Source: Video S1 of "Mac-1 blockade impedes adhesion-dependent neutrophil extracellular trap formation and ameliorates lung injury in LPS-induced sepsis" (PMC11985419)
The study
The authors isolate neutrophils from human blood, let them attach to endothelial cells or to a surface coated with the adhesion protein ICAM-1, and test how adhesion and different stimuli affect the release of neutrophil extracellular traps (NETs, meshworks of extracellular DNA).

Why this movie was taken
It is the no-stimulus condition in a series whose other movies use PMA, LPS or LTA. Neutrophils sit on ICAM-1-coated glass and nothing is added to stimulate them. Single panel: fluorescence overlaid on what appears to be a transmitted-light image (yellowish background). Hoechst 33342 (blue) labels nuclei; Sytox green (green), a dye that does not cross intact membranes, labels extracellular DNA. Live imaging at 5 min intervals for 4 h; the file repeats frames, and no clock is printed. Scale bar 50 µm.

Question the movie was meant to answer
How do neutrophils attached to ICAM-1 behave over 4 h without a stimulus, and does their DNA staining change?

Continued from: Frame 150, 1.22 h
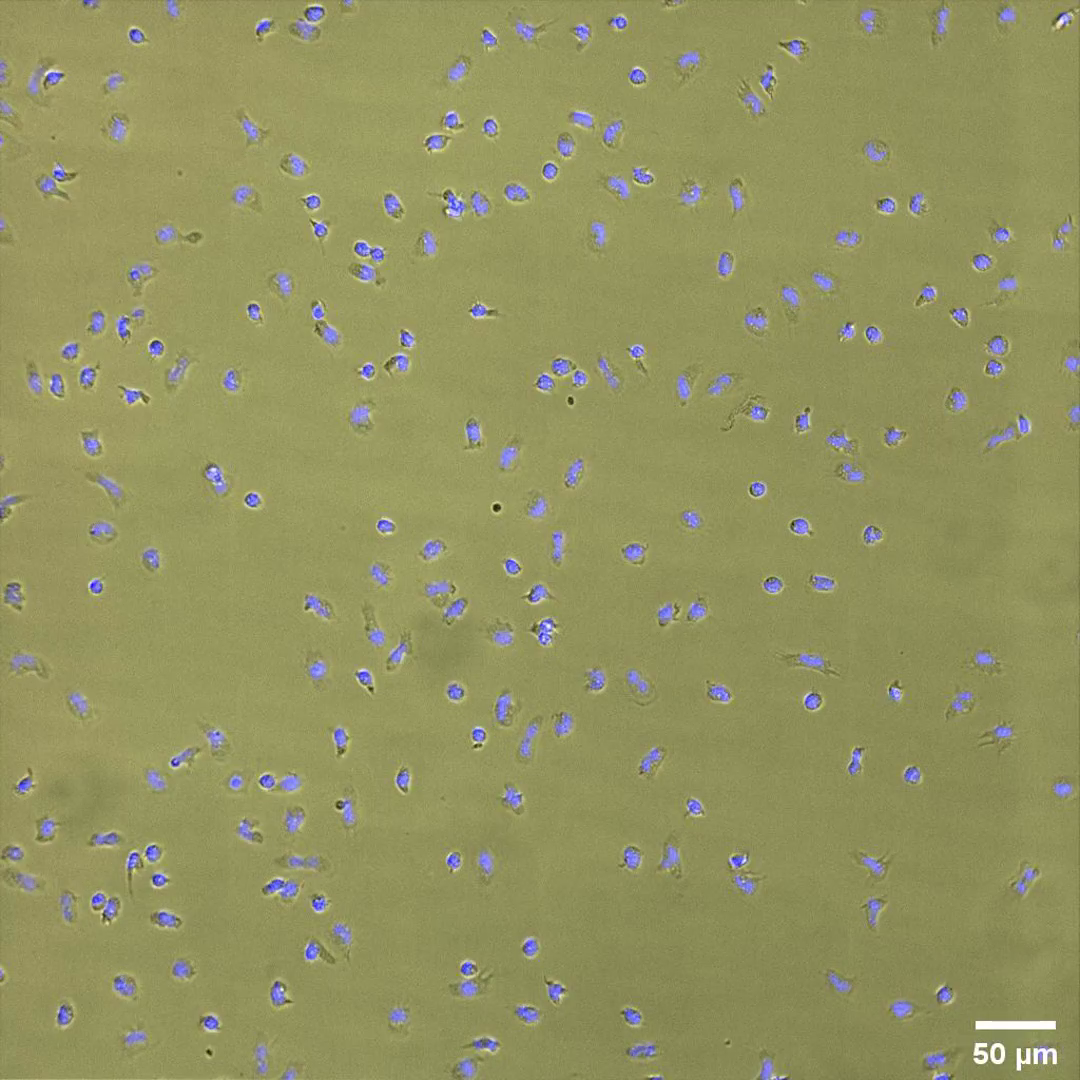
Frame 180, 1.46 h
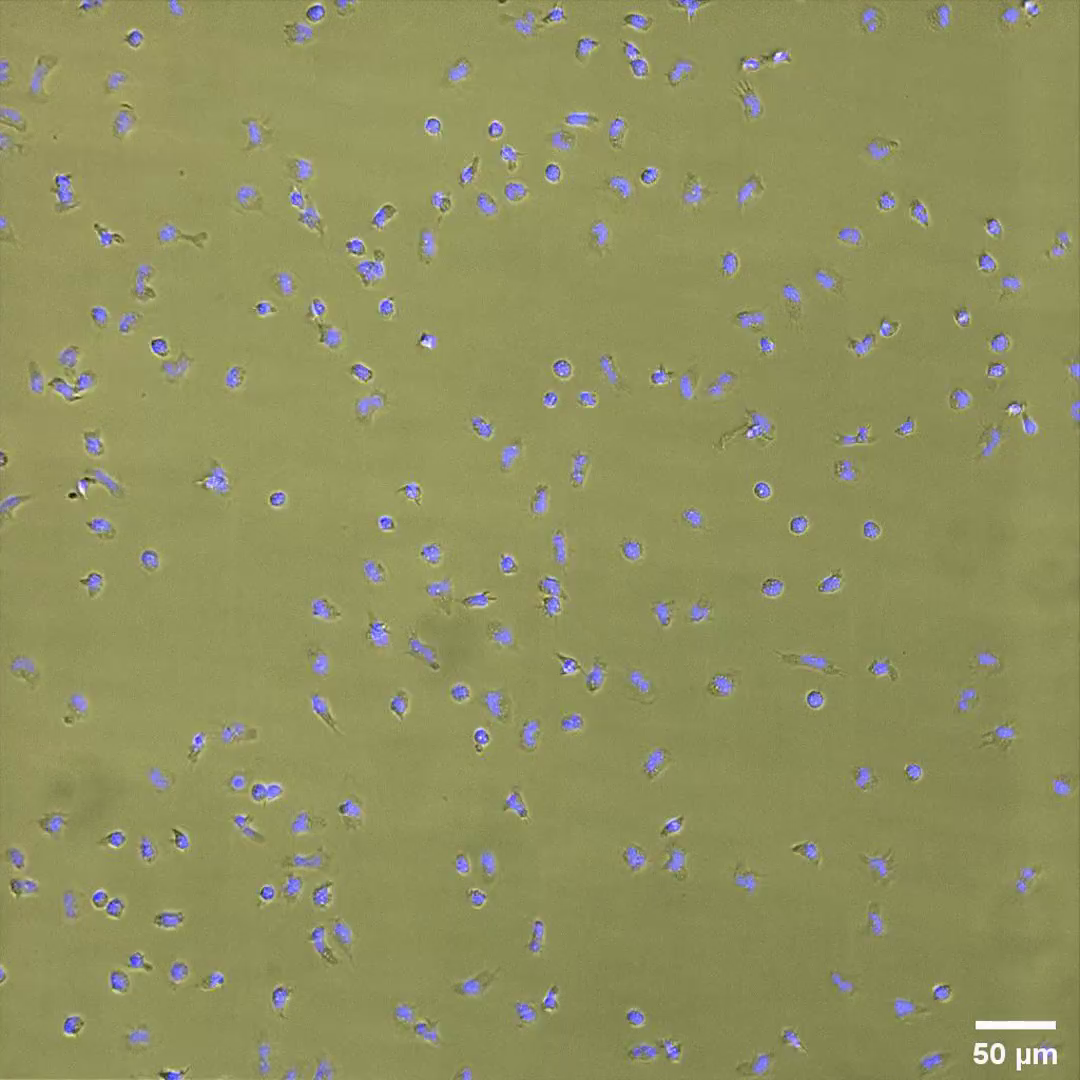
Crawling neutrophils have broken up the tight groups from the last note. The lower bright-edged group separated within about 5 min, the upper one also dispersed, and the central trio now shows clear gaps. This fits chance collisions better than sustained attraction.

Left of centre, a crawler probably climbed onto a spread neighbour and stayed for 5–10 min before moving to the cell beside it. The first cell turned and shifted, while the second now looks compact and bright-edged.

In the lower left, a tailed neutrophil probably travelled about 45 µm in 5 min, trailing a fine strand, then continued more slowly, covering nearly 30 µm in the next 5 min. Its earlier tail pointed along that path, so it may have reversed polarity, although a close neighbour makes its identity uncertain. The anchored spindle cell remains about 40 µm long. In the same area, the spread neutrophil holding the unstained body shortened its Hoechst-stained nucleus from about 14 to 9–11 µm within 5–10 min, so it is less stretched than before.

Nuclei stay contained. Scattered pale spots sit mainly in compact or overlapping cells, where refraction is likely; there is no clear Sytox signal or DNA cloud at nearly 1.5 h.

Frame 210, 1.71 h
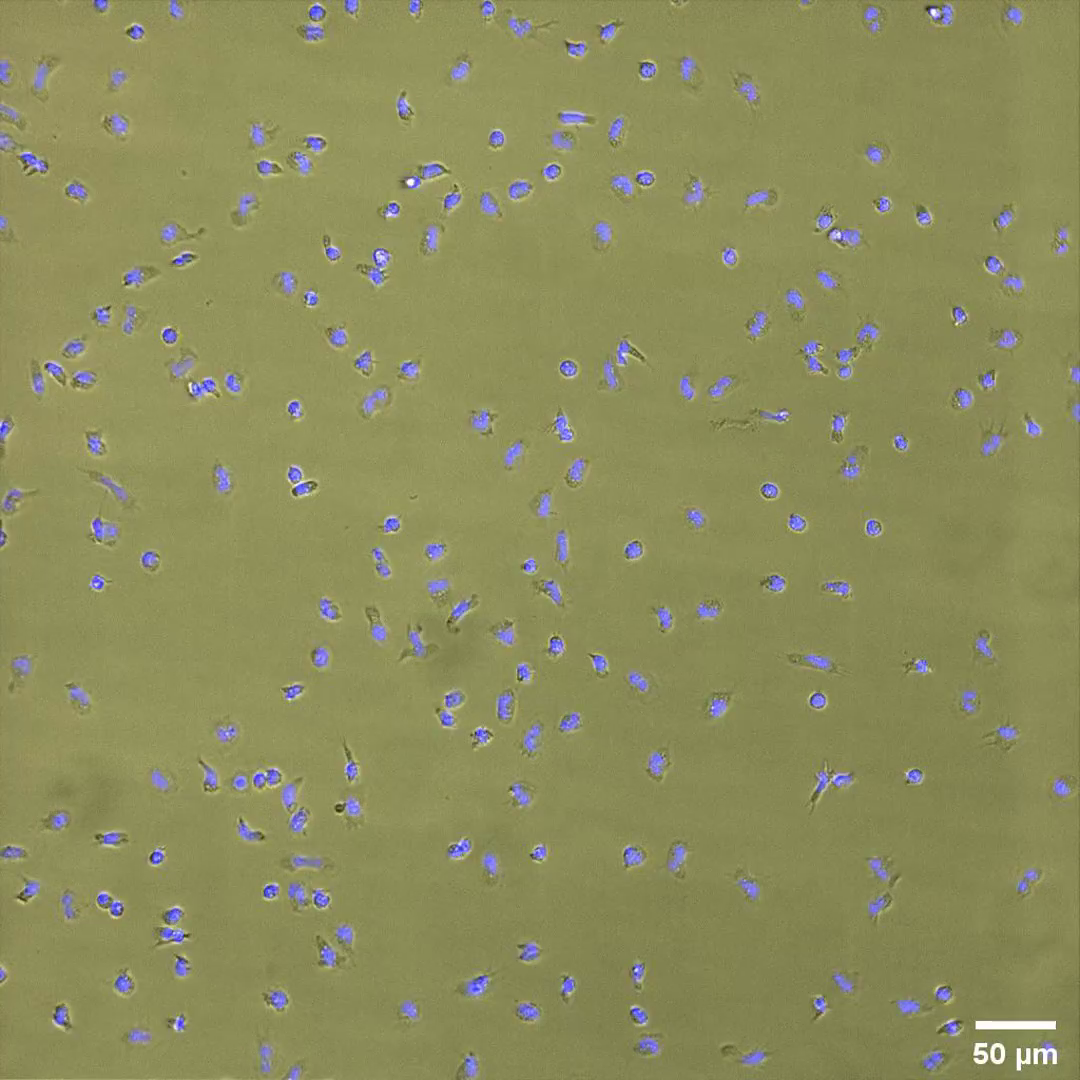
Crawling neutrophils can stop and repolarise, so a compact cell has not necessarily finished migrating. Near the centre, an elongated crawler rounded up, stayed almost in place for about 5 min, then stretched to roughly 25 µm again. Its longer neighbour turned its axis and ended in a splayed, forked edge, probably because competing protrusions still gripped ICAM-1.

Just below them, a crawler met the end of a spread cell and apparently let go by the next time point. The spread cell kept an elongated, contained nucleus, so recoil does not follow every contact. Further right, a crawler now draws out a thin granular strand, spanning nearly 50 µm in all, while the anchored spindle cell barely moves. New contacts include a loose group in the upper right.

Several earlier pale spots have vanished and others appear in different compact cells, which supports refraction. Hoechst-stained nuclei remain contained, with no clear Sytox signal or DNA cloud after 1.7 h.

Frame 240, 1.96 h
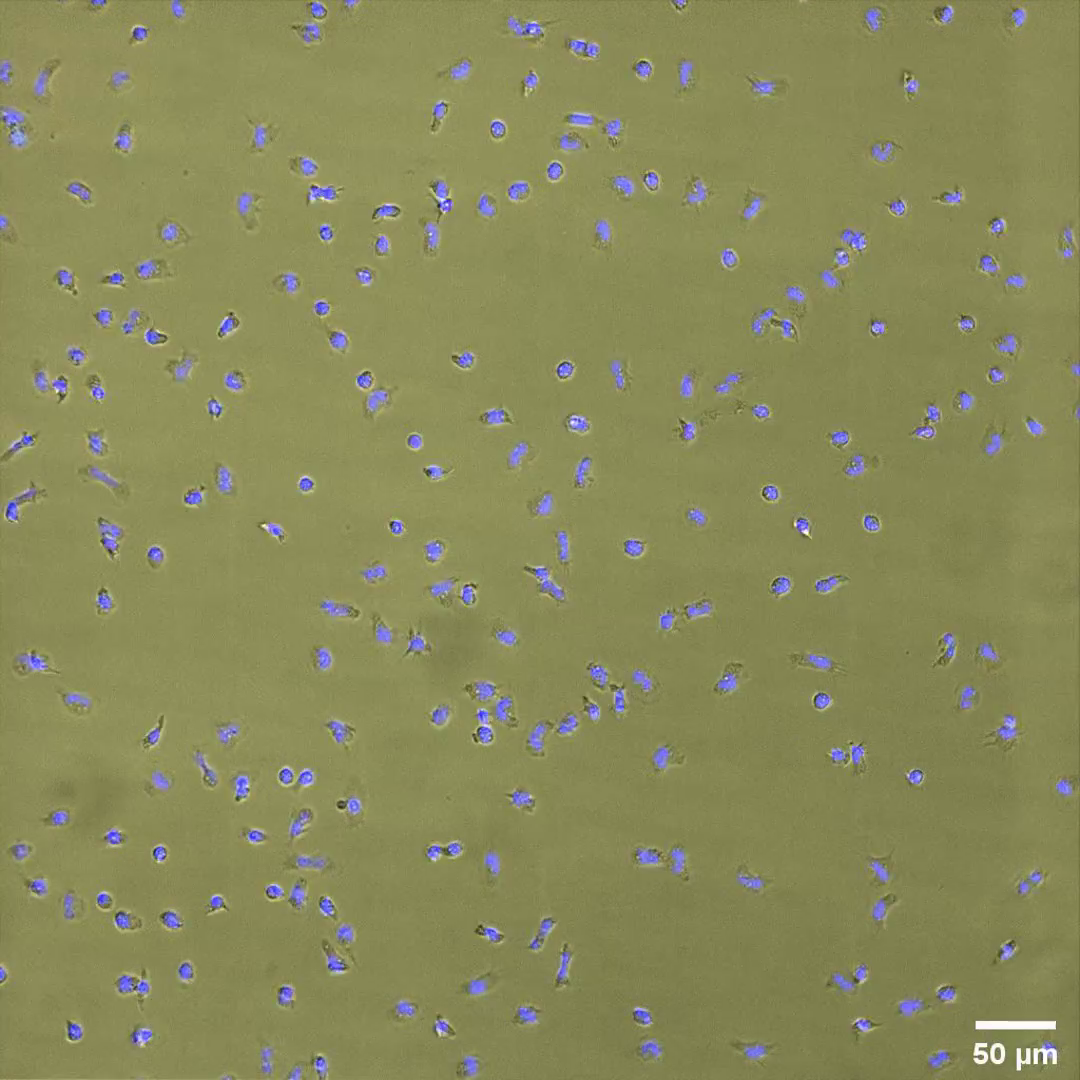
Neutrophils remain motile on ICAM-1 and still regroup locally. Just below the centre, a crawler lay over a spread neutrophil for 5–10 min, and the overlap then resolved into separate bodies. Compact cells now crowd beside them, while other crawlers line up along nearby spread cells. Local attraction remains possible, but the loose upper-right group has dispersed, so grouping is still reversible.

Right of centre, the cell that trailed a long granular strand is now round. The strand beside it looks beaded and interrupted, so it has thinned and may be partly torn. The forked cell near the centre first stretched, then drew in to a compact body with short spikes, consistent with contraction against remaining anchors. The anchored spindle cell stays about 40 µm long. In the lower left, the neutrophil holding the unstained body now has a nearly round nucleus.

At the upper-left edge, where cells had crowded, one neutrophil has rounded up and carries a pale tint over its Hoechst, slightly stronger in Sytox than other cells nearby. It is too weak to call membrane leakage. Elsewhere nuclei stay contained, with no DNA cloud at nearly 2 h.

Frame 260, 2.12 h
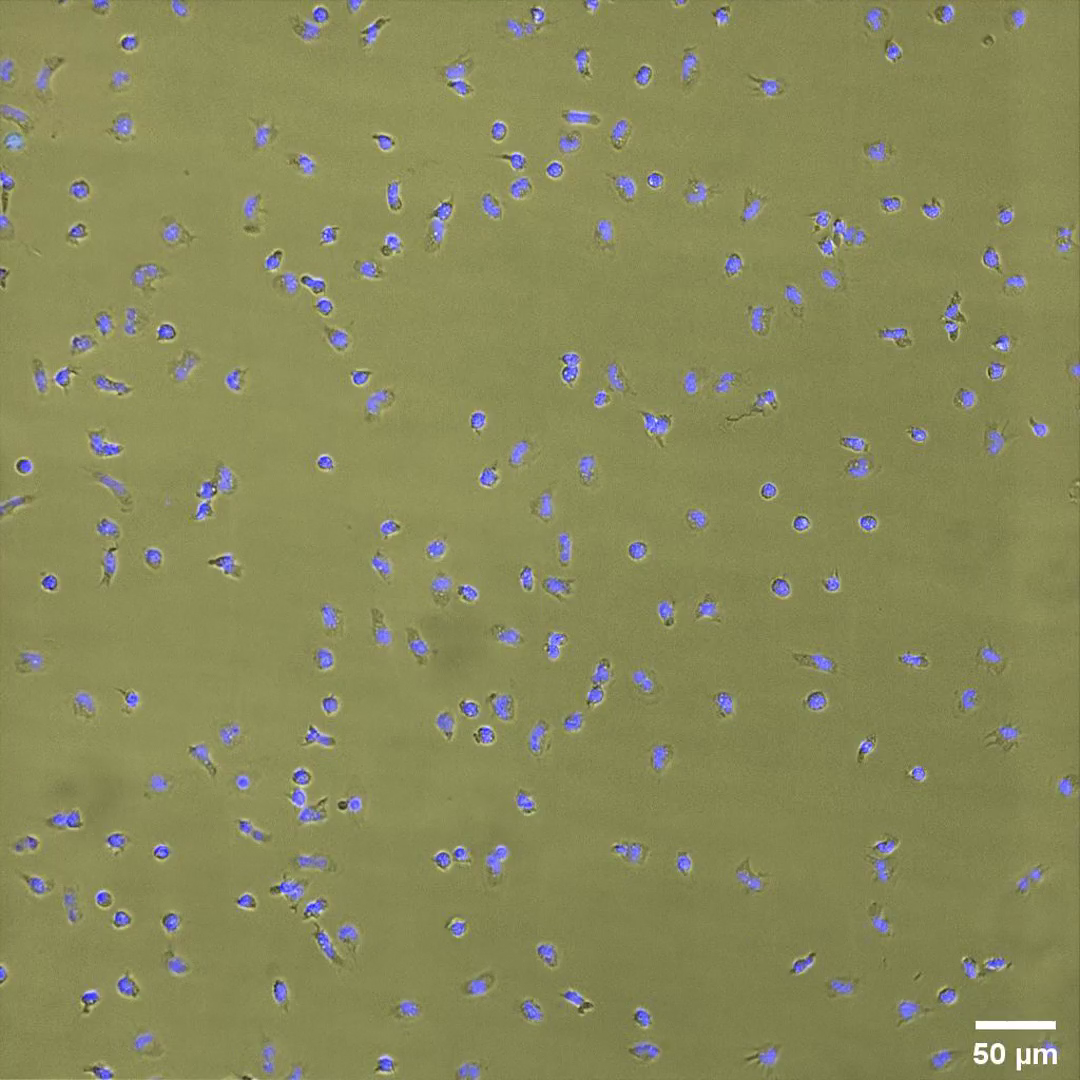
Neutrophils on ICAM-1 keep crawling and separating, but one cell is now probably losing membrane integrity. At the upper-left edge, the rounded neutrophil with the pale tint gains a steadily stronger signal that looks like Sytox over Hoechst and is matched by no other cell. Unlike the earlier edge glints, it fills the nucleus and is still there 5 min later. With no DNA cloud spreading from it, isolated cell death would explain it at least as well as NET release.

Elsewhere, adhesion remains reversible. The crowd below the centre loosened into cells with clear gaps, and a bright glint in the neighbouring chain came and went, as refraction would. A compact, spiky neutrophil near them stretched into a smoother, elongated body, probably by concentrating protrusion along one axis. Right of centre, the granular strand that had seemed broken was gathered up against its cell, then extended again to about 30 µm in a new direction. It therefore stays joined to the cell and its far end is no longer fixed to ICAM-1.

The neutrophil holding the unstained body has a round nucleus, as does the stationary cell near it that lost its lobes earlier. Both nuclei remain Sytox-negative and contained.

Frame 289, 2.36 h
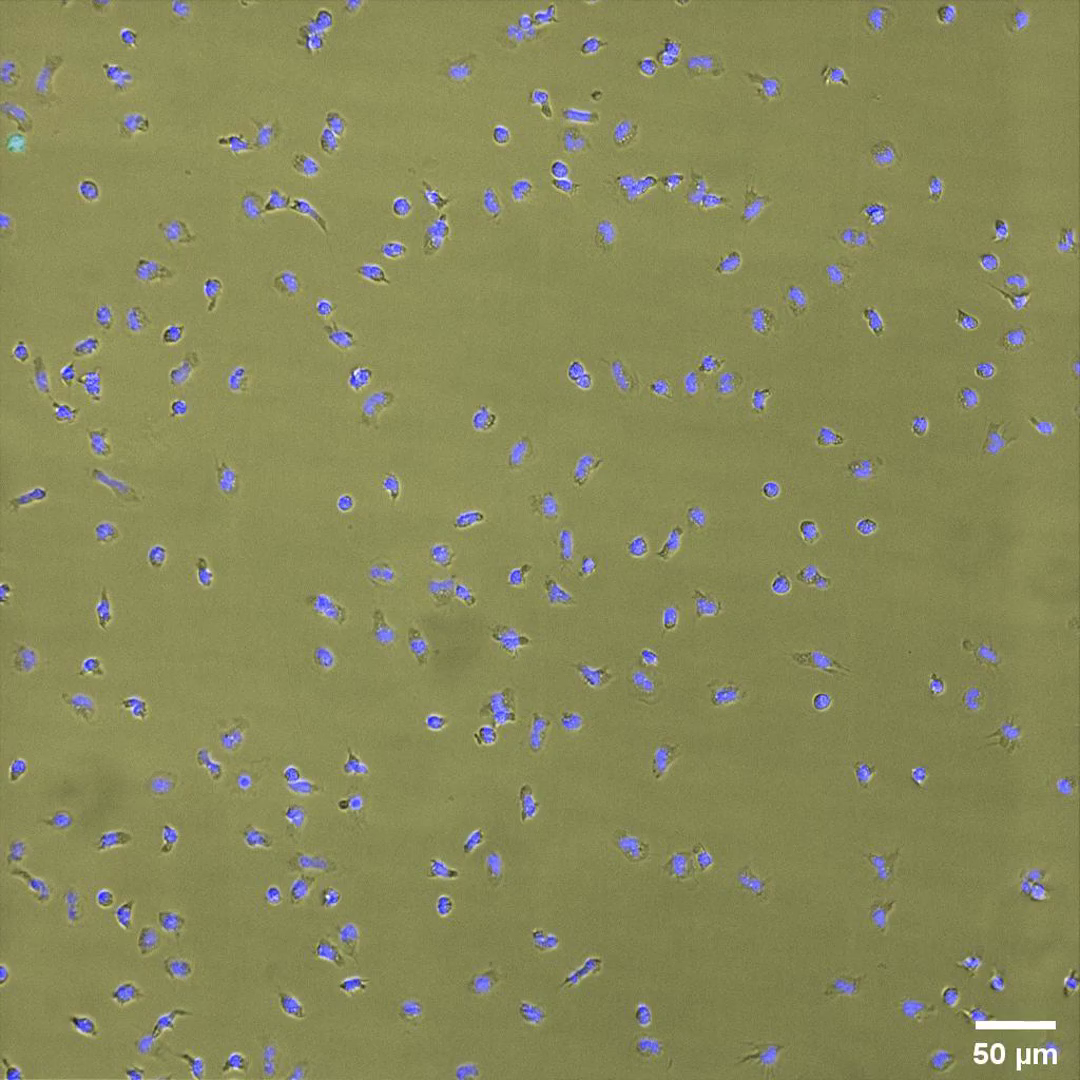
One neutrophil has now probably lost its membrane barrier. The rounded cell at the upper-left edge keeps its signal, which is now stronger and more clearly Sytox over Hoechst, at nearly the same site throughout. Persistence and filling of the nucleus rule against refraction. The stained DNA looks slightly granular but stays about 11 µm wide, close to nuclear size, with no cloud or strands, so lytic death with retained chromatin fits better than an expelled NET, although early NET release cannot be excluded.

Its neighbours remain intact and many are motile. Below and left of centre, a compact crawler probably stretched to about 35 µm, then shortened over the next 10 min as its rear caught up, still moving forward. Right of centre, the granular tail was bundled against its cell and then disappeared, so the cell probably drew it in.

In the lower left, the neutrophil holding the unstained body condenses its nucleus: the round Hoechst body shrinks from about 8 to 7 µm and brightens. It stays Sytox-negative, so its membrane holds. Such compaction resembles apoptosis, which unstimulated neutrophils can enter on their own (PMC11725587), though no death marker is present. A very bright glint in another cell vanished, unlike the Sytox signal.

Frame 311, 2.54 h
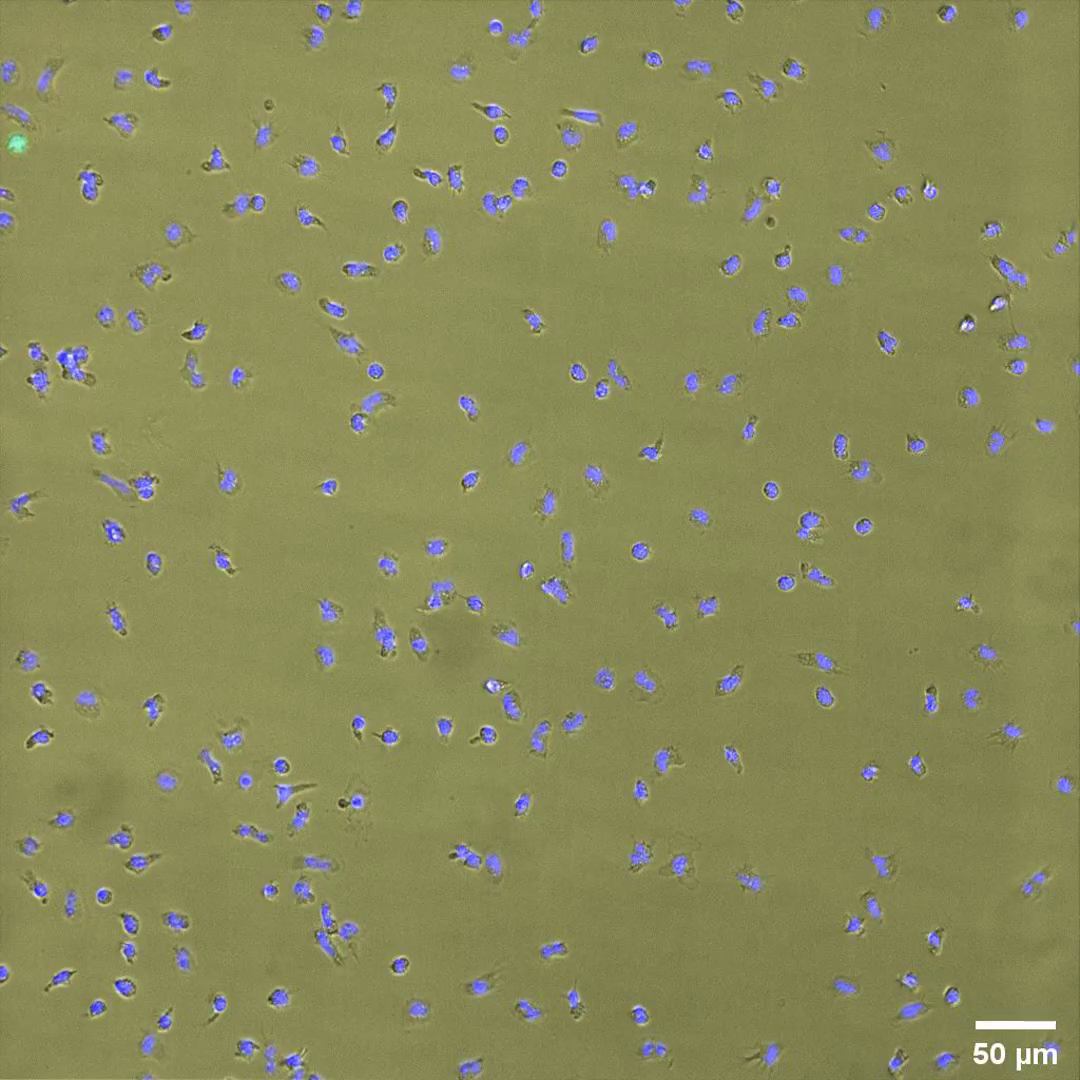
The neutrophil at the upper-left edge has become more permeable, or its DNA more accessible: its Sytox signal rises further, most clearly by the end, and now nearly masks Hoechst. The cell stays in place and its grainy DNA keeps roughly nuclear dimensions, about 11 µm, so lysis with retained chromatin still fits better than NET expulsion, though some decondensation is possible.

Below and left of centre, the neutrophil holding the unstained body is now surrounded by a faint, granular veil roughly 30–40 µm across, around a round nucleus condensed to about 7 µm; a second, lower and right of centre, also shows a thin, ruffled margin. Actin-driven flattening could produce both, but the condensed nucleus of the first suggests a cell that is shutting down while its cytoplasm stays stuck to ICAM-1. Without Sytox in their nuclei, the veils are unlikely to be DNA clouds.

Other neutrophils still crawl and exchange partners: several have crowded into a tight group at the left, while the cluster below centre has partly opened. The anchored spindle cell barely moves. Very bright glints appear in a few compact cells only at the end, so refraction is likely, and clear membrane failure remains confined to one cell.

